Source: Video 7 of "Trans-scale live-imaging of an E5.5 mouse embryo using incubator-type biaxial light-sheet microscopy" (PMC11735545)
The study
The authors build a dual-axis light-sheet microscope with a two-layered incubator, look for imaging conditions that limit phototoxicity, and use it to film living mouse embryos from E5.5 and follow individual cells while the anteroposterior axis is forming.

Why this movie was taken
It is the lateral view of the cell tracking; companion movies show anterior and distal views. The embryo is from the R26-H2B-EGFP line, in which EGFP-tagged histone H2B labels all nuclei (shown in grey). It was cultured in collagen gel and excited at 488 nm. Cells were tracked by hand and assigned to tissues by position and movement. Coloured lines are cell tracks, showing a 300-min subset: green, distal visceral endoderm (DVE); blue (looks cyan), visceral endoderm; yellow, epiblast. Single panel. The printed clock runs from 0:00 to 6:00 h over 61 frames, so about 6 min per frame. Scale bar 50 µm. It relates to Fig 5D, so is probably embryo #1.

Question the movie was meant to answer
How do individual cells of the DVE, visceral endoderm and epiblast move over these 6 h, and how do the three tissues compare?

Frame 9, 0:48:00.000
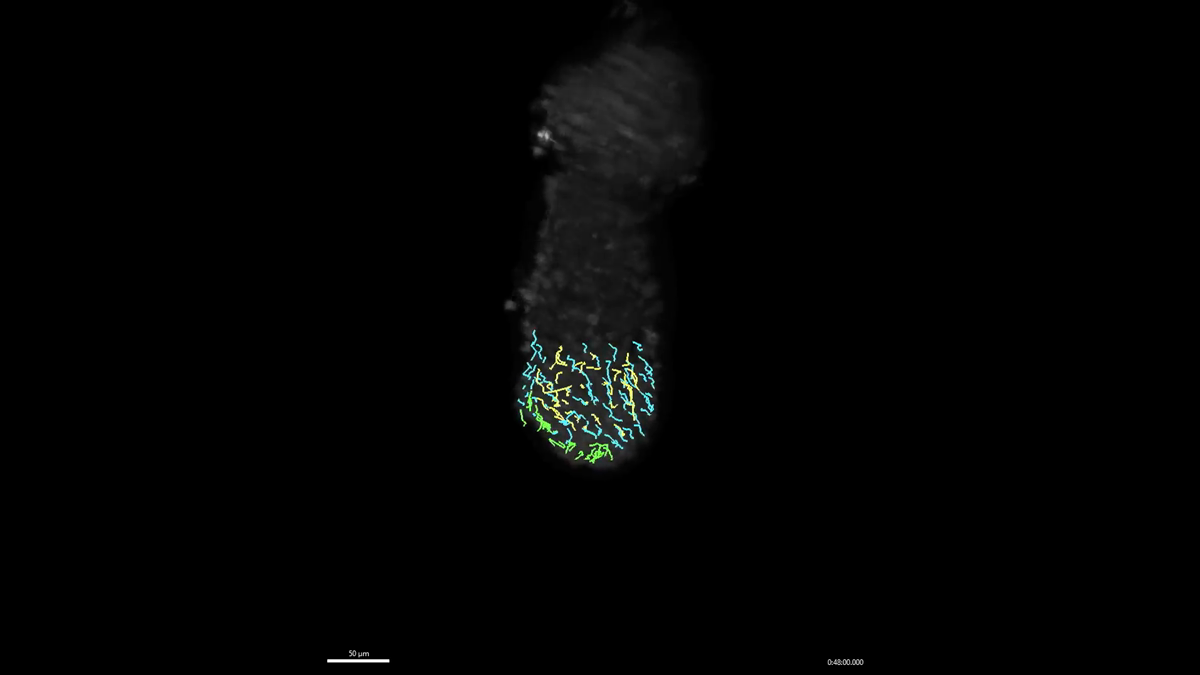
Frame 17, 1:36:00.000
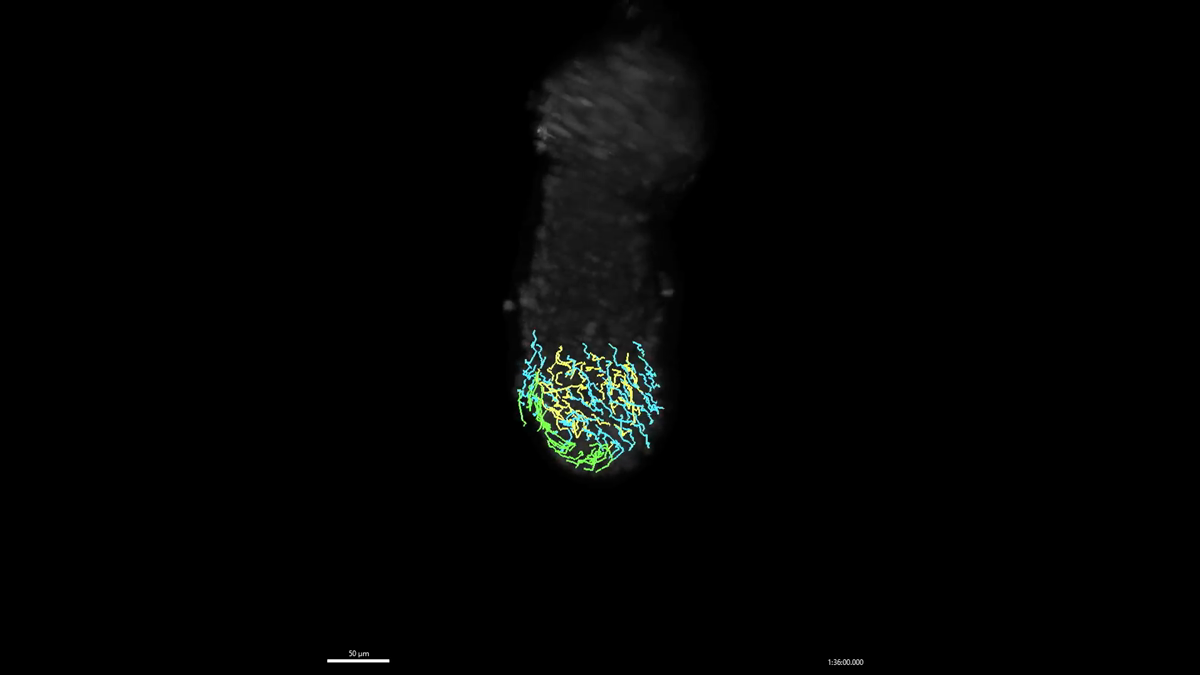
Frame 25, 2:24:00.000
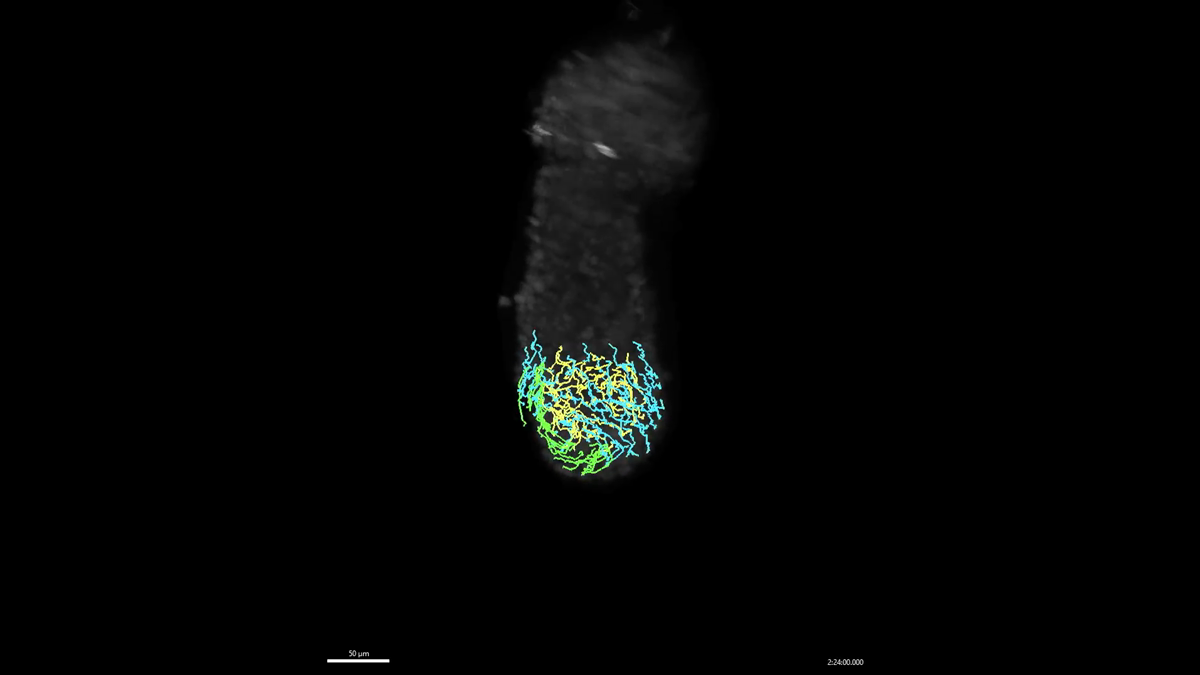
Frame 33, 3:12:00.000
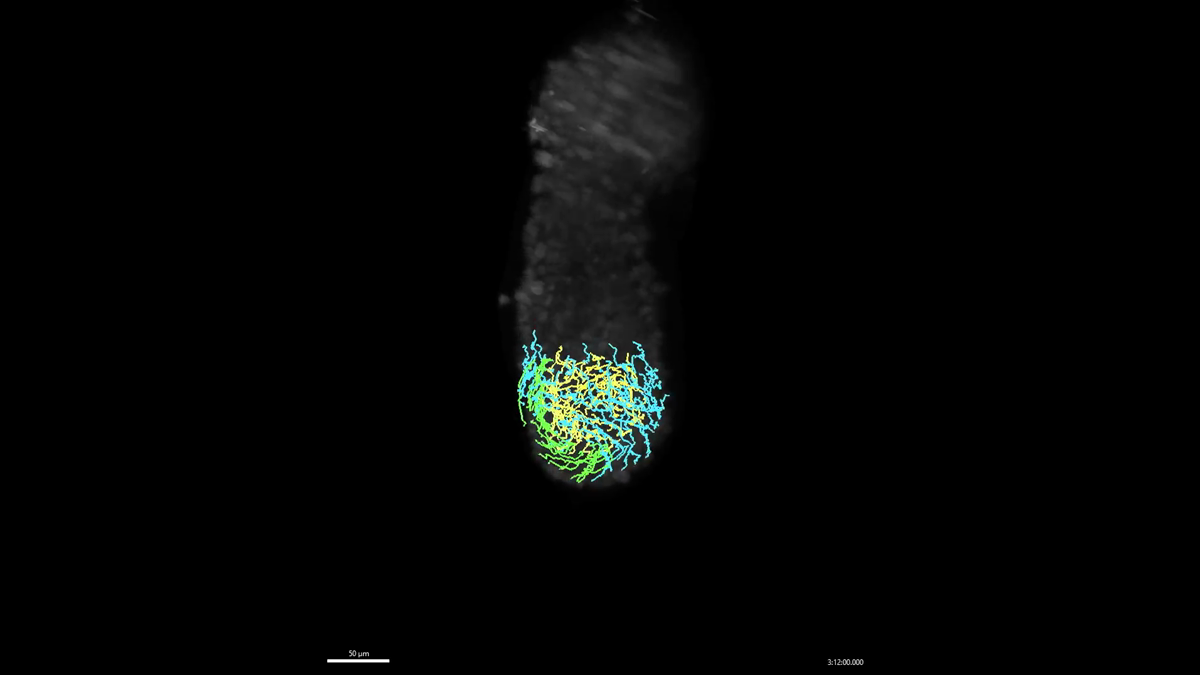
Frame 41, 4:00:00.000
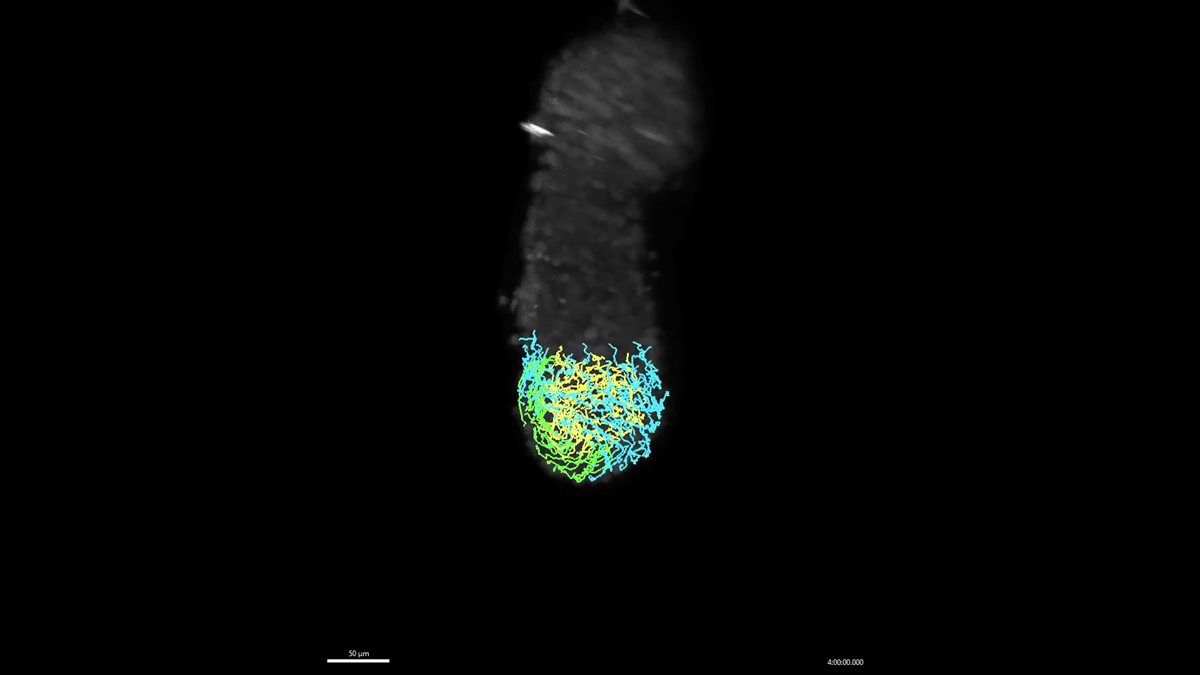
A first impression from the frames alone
The DVE label may hold two successive populations: an early flank group and a later tip group. Seen: the first tracks already show DVE-labelled cells in two clusters, one on the flank and one at the tip, with few cells between. The flank group leads from 0:00, while the tip group stays tangled until about 1:00, then streams out and fills in behind. The flank group later stalls and spreads sideways while the tip group is still leaving. Known: lineage work describes early Lefty1/Cer1-positive DVE cells leading later-arising AVE cells, with the early cells ending up lateral. Inference: one label may combine leaders and a distinct follower population. A single population with leader-to-follower delay could look the same.

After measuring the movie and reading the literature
Flank cells lead; two populations not shown
In one early mouse embryo, cells labelled as the distal signalling centre start moving on the flank before the tip, but cells lie between the groups and the whole embryo end shifts at the same time, so the movie does not show that flank and tip are two kinds of cell.

The distal visceral endoderm (DVE) sets the head end of the mouse embryo by moving from the tip up one side. The first reader saw green DVE tracks begin as a flank and a tip group, the flank leaving first, and asked whether one label hides two successive populations.

What cannot be tested comes first. The embryo carries no Hex, Cer1 or Lefty1 reporter, and the authors assigned DVE by position and movement, so identity is open. Only one embryo is filmed with tracks.

The two clumps are visible at frames 2-4, but about four tracks lie between them. Neither the lateral (n = 20) nor the distal view (n = 22) has a gap larger than a uniform scatter would give. A mixture test slightly favours one class in the lateral view and two in the distal view, so the clustering is undecided and weak.

The tangle at the tip partly reflects shared motion. In the first hour epiblast and other visceral endoderm move distally and to the right, as does the outline here and in the raw projection. Tip cells can look stalled while beginning to move against it. Some of this may be counter-flow, not drift.

A flank lead survives the comparison: 3.1±0.7 pixels per frame relative to non-DVE cells in frames 2-6 (6 tracks) against 0.2±1.2 at the tip (6 tracks). Middle and tip cells then speed up together.

Single cells do not split as proposed. After correction, 7 of 10 distal cells start at 18-42 min and 3 at 60-66 min. Among the seven tip cells, four start by 30 min and three late, so the tip is not one late group. Against a simple single population, onset times favour two classes at a small threshold, though not clearly at a large one or without correction. Against a smooth front-to-back wave, start position did not significantly predict onset in any of 24 settings.

The paper's Fig 5D already plots these tracks by time, and Fig S5 shows two more embryos with no evident gap. Its reported early shrinkage in this embryo, at 2:06-2:12, falls after the period I measured. It does not discuss subgroups.

The biology is established: a lineage-labelled second group follows the first over about a day, and leading and trailing cells, arrest and lateral spreading occur within one Hex-positive population.

Verdict: flank-first movement seen in one embryo; the flank/tip population split is unsupported; its cause is untested. Late departure of 3 of 10 distal cells is a lead only.

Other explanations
1. Two successive populations, early DVE then later AVE, divided as flank and tip: about 12%. For: a review describes a second group following the first (PMC4216468). Against: 4 of 7 tip cells start early; the described replacement spans E5.5-E6.5, while the lag here is about an hour; cells at the tip at E5.5 are the first group in that scheme. Not excluded without labels.

2. Two departure classes WITHIN the tip group (3 of 10 distal cells late): about 15%. For: BIC at 4 px and partly 6 px. Against: disappears at 10 px and in raw coordinates; hand tracing; one embryo.

3. The apparent gap is mainly untracked or non-green cells: about 5% as sole cause, likely a contributor. For: Video 3 shows nuclei across the distal cap; one hemisphere was tracked. Untested: which of those nuclei are DVE.

4. No real lag, only bulk motion: about 3%. Against: flank 3.1±0.7 v tip 0.2±1.2 px/frame relative to non-DVE cells in frames 2-6, about two standard errors apart.

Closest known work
Nearest: PMC4216468 (passages read), a review summarising Takaoka 2011 (not opened): early Lefty1-labelled cells move up then laterally, and a second population follows from the tip. Same idea; differs in using lineage labels and about 24 h.

PMC2914637 (passages read): Hex-GFP imaging, 5-7 leading cells with long protrusions, trailing cells with shorter ones, then stop and lateral spread.

PMC3274502 (passages read): ordered AVE migration over 4-5 h, abrupt stop, lateral motion.

PMC11511681 (passages read): two AVE sub-clusters at 5.5 dpc and three at 6.5 dpc, by transcript.

PMC5686177 (passages read): DVE guides later-arising AVE; DVE-derived cells lateral at E6.5.

PMC12548847 (passages read): Ca2+ and DVE migration; no onset subgroups in the passages read.

Left as new: only per-cell onset times for ten distal cells in one embryo, too few for a claim.

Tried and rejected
My earlier reading of a front-to-back wave among distal cells was dropped: no setting reached significance. Automatic linking loses cells where tracks overlap, favours moving cells and can swap at crossings (d and f), so it was used for group means only; ten distal cells were traced by hand from arrival-time maps. Removing b' left the conclusions unchanged. A time-by-angle plot was contaminated by greenish edges of other tracks. Two crops of Video 3 missed the tip and were redone. Not run: 3D tracks (unavailable), nuclear tracking in Video 3, final circumferential position per cell, per-cell flank onsets.

